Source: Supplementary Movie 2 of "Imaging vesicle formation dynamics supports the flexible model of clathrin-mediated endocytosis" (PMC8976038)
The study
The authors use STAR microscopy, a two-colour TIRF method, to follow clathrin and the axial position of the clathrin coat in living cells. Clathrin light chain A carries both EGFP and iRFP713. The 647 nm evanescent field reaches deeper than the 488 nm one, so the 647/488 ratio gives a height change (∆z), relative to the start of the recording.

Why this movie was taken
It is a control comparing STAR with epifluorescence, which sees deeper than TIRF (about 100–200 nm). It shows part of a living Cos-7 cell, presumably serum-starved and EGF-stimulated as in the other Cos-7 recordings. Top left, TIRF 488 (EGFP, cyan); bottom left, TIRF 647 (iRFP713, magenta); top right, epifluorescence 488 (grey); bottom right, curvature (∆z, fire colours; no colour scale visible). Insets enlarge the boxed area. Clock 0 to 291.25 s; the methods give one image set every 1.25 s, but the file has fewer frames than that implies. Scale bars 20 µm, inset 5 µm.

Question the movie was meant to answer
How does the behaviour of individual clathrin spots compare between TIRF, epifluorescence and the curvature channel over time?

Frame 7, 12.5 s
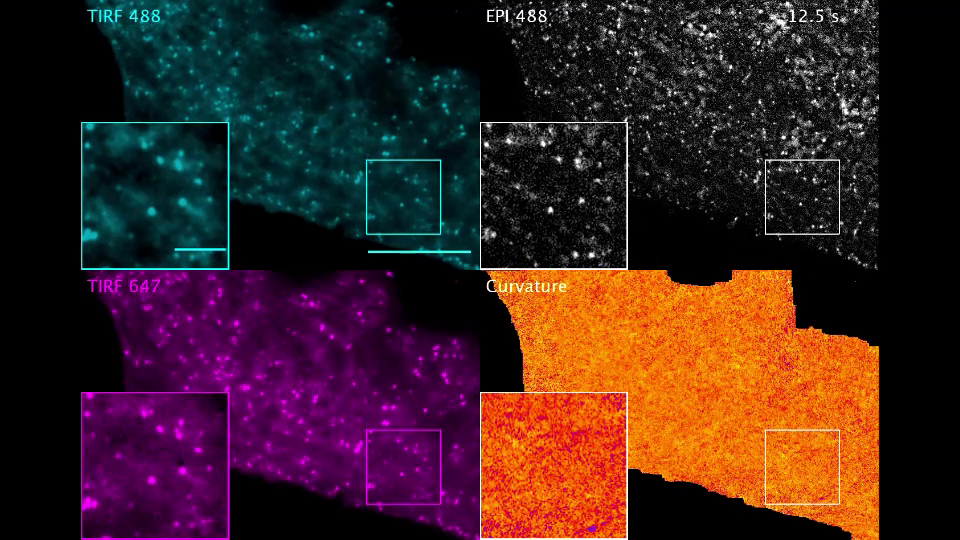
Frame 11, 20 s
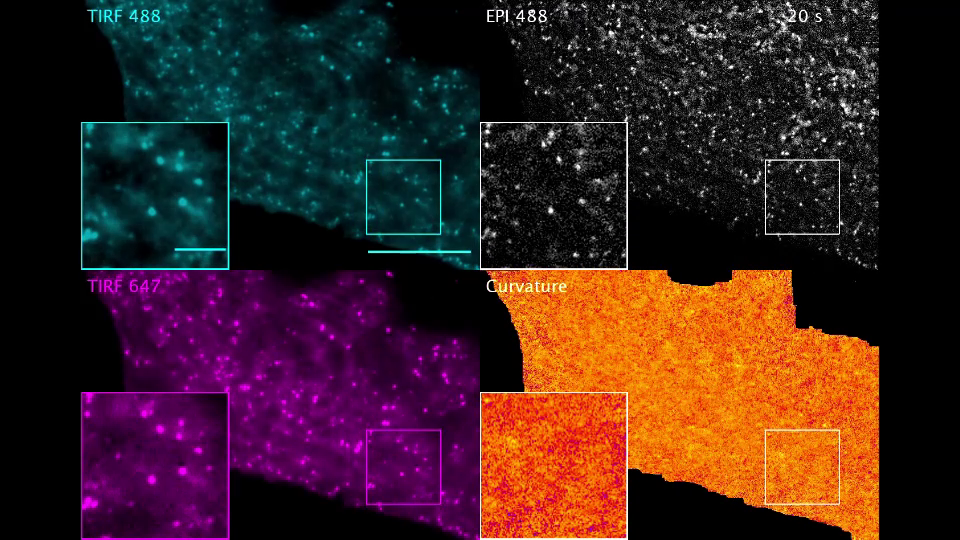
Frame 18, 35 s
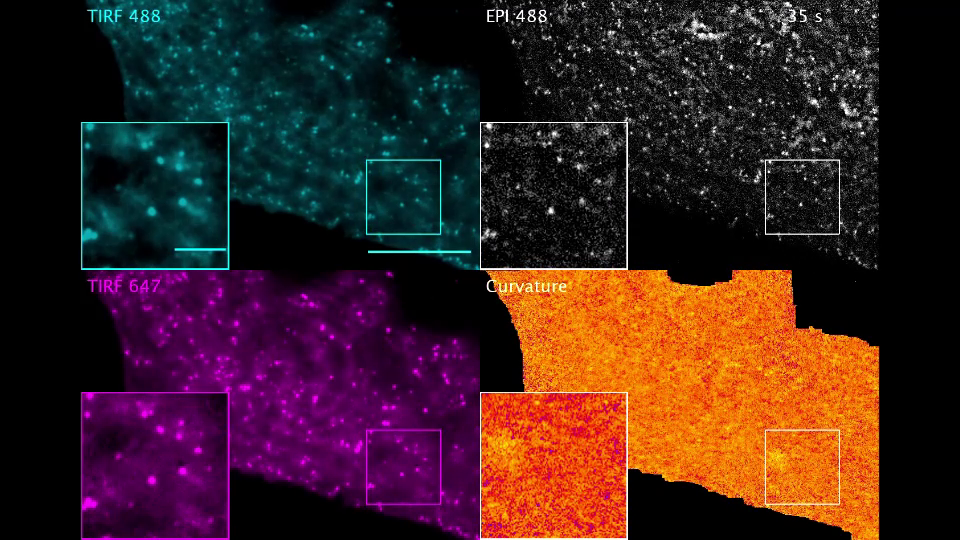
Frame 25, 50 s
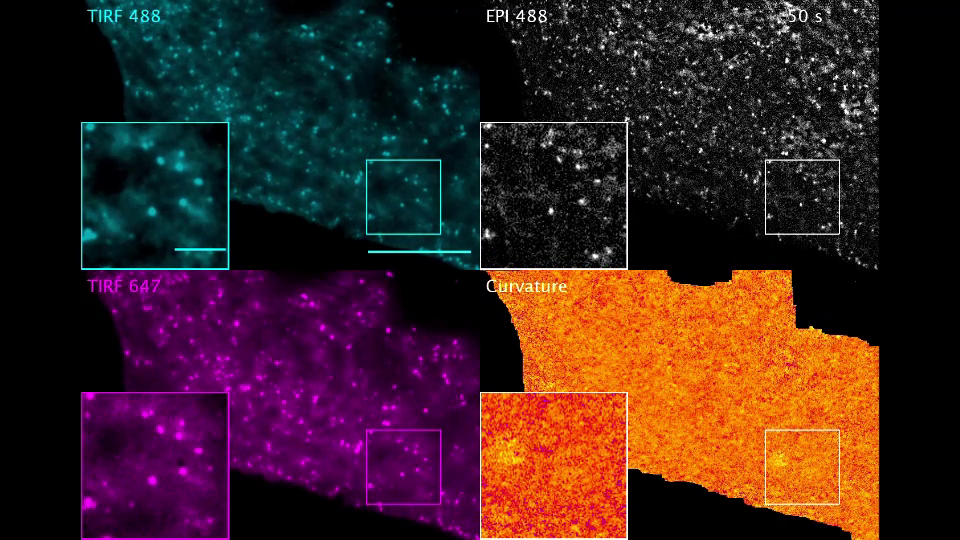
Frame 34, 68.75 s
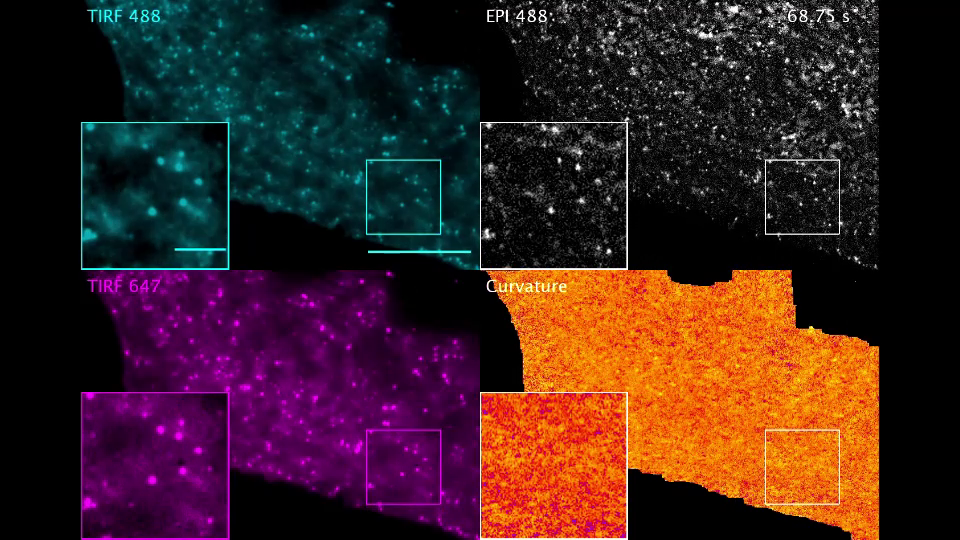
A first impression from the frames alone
The same stretch of underside probably lifts twice, and a small coat at its edge is lost each time. Both TIRF channels darken and ∆z rises over a patch 2 to 3.6 µm wide at about 8-70 s and again, slightly lower, at about 170-235 s. TIRF 488 falls proportionally more than TIRF 647 in the first episode, as expected for displacement from the glass. The patch is far wider than a pit. A small coat at its edge fades by about 50 s, rebuilds by about 140 s and fades again in the second episode. Inference: local loss of membrane-substrate contact may destabilise a coat whose site survives. Two episodes cannot prove coupling.

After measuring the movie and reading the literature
A cell's underside patch dims and recovers twice
In one cell a 3-micrometre patch of the underside twice dims and reads as higher above the glass, and a clathrin spot at its edge vanishes and regrows both times, but spots elsewhere in the same cell do the same without such a patch, so a link is not shown.

What cannot be tested comes first. Whether the membrane lifted needs a membrane marker or reflection image, and this movie has only clathrin. Whether lifting removes coats needs many patches; the base-rate test I could run came out against a special link for this coat.

What is seen is solid: one patch, two episodes, one cell. In a disc on the patch the 647 signal falls by 62 % by 33-39 s, recovers by about 115 s and falls by about a quarter at 208-231 s. The height channel rises both times, more in the first, while a distant disc is steady. The first footprint is about 2.9 µm wide; the two dark areas share 6.4 of the smaller one's 7.1 µm². Of 14 wide dark patches with rising ∆z in this field it is the strongest, but 22 others have falling ∆z.

Displacement of the clathrin-bearing layer is the best reading. An organelle above should lower ∆z (inference), and dimming does not always raise it: where the coat disperses, ∆z drops below its ring. A clathrin-free layer at the membrane, or residual light that background subtraction outside the cell leaves, is not excluded. Epifluorescence haze also falls, and the coat's own colour ratio gives no clean sign of rising.

The coat's history is also seen. It vanishes at 46 s in TIRF and 48 s in epifluorescence, so clathrin truly leaves. It regrows to a maximum at 155-168 s, is lost again at 172-176 s with epifluorescence lagging, and starts to regrow from about 221 s, while the patch is dark.

Cause is untested, and the evidence leans away from it. The losses fall at different phases of the two episodes. Eight of 225 sites (647) lose and regain a coat at least twice, seven of them elsewhere; only 7 of 103 losses have a raised surround, against 3.9 +/- 1.4 by chance, target included. A slight mean shift in ring ∆z at losses could be spot leakage. Coats are scarce in dark patches of either ∆z sign, in the movies tested.

The paper's figure for this experiment shows averaged puncta only. Its authors exclude a global membrane fluctuation and reject tracks overlapping the first ten frames, which would have removed this coat's first life. The nearest paper opened, the original STAR paper, already names membrane undulation and a local reference against it. What is left as new is a single clear, repeated example of a known caveat.

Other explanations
1. Coat: ordinary turnover at a reused site. Now favoured, about 65 %. With the target detected as positive control, 8 of 225 sites (647) show at least two losses and two gains, target included; 19 of 225 have at least two losses. Epifluorescence gives 13-15 of 225. So the pattern is uncommon but not special, and occurs away from this patch.
2. Patch: a clathrin-poor layer (dense cortical actin, adhesion) at the membrane; same optical signs. Not excluded, about 15-20 %.
3. Patch: organelle pressing on the underside; fits dimming and the epi fall, ∆z sign against (inference). About 8 %.
4. Patch: ratio artefact from in-cell non-evanescent light. The pipeline subtracts background measured outside the cell, which does not remove it; dimming would then raise the ratio. The coat-site sign and the many ∆z-down patches argue against. About 8 %. Misregistration: the roughly round patch lacks the +/- pair of the Movie 3 hole.
5. Coat only carried out of the evanescent field: excluded for loss 1, where epifluorescence is lost within one frame. In loss 2 epi lags, like the paper's 'Internalization' group; internalisation, or lifting then disassembly, both remain.

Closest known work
Nearest: PMC4595625 (opened), the original STAR paper, Cos-7 with EGFR. Same: method, cell line, and membrane undulation named as a caveat, removed by a reference to adjacent membrane. Differs: no wide patch described in the passages read.
PMC5762918 (opened): ventral membrane height oscillates (very rough maximum 140 nm) with F-BAR waves. Differs: immune cells, travelling waves, seconds; no clathrin passage returned.
PMC10787898 (opened): trypsin de-adhesion raises basal height fluctuations and clathrin pits. Opposite direction to the first reader's inference.
PMC6148028 (opened): trypsin or Cilengitide dissolves clathrin plaques. Same direction, but plaques, induced, no height measured.
PMC2731173, PMC5511353: seen in searches only.
Left as new: one spontaneous, reversible 3 µm ∆z patch in a clathrin STAR movie, twice at nearly the same place. Coat loss beside it adds no established novelty. My ten-odd searches of open papers do not prove absence.

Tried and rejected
Results against, or not usable:
- Base rate: repeat loss and regrowth at 8 of 225 sites (647), 13-15 of 225 (epi). With the stricter brightness cut 4 of 150 (647) and 2-3 of 150 (epi); in one setting of that cut and one of the other, the target's second epi loss is not scored.
- Coupling: losses with ring ∆z raised by more than 20 units: 7 of 103 (null 3.9 +/- 1.4) and 6 of 108 (3.8 +/- 1.4) in 647; 8 of 126 and 11 of 133 in epi (null 5.2, 5.7). These include the target. Mean ring ∆z at loss is about 2 units above random times (p at most 0.044 in all 8 settings); the patch is 59-78 units. A small real association is possible, but ring leakage from the spot is not excluded, and 96 of 103 losses occur without a raised ring.
- Track-loss hazard: 0 losses in only 27 s of dark-background track time, against 138 in 42213 s; no power. Darker background after loss (z about -4) has a mirror effect at births; likely spot leakage.
- Spots are fewer in wide ∆z-up dark patches (647 p=0.010, epi p below 0.005; Movie 1 p=0.042; Movie 3 p=0.13, 2 events), but also in ∆z-down ones (p=0.050, below 0.005; 0.004; below 0.002): follows darkness, not height.
- Coat 488/647 ratio before loss 1 goes 0.55, 0.64, 0.66, 0.62, 0.51, 0.60: no steady fall, so no clean sign that the coat rose with the patch.
- Fire table inversion fitted poorly; 488 fractional fall in episode 1 unusable (display clipping). No nanometre values.

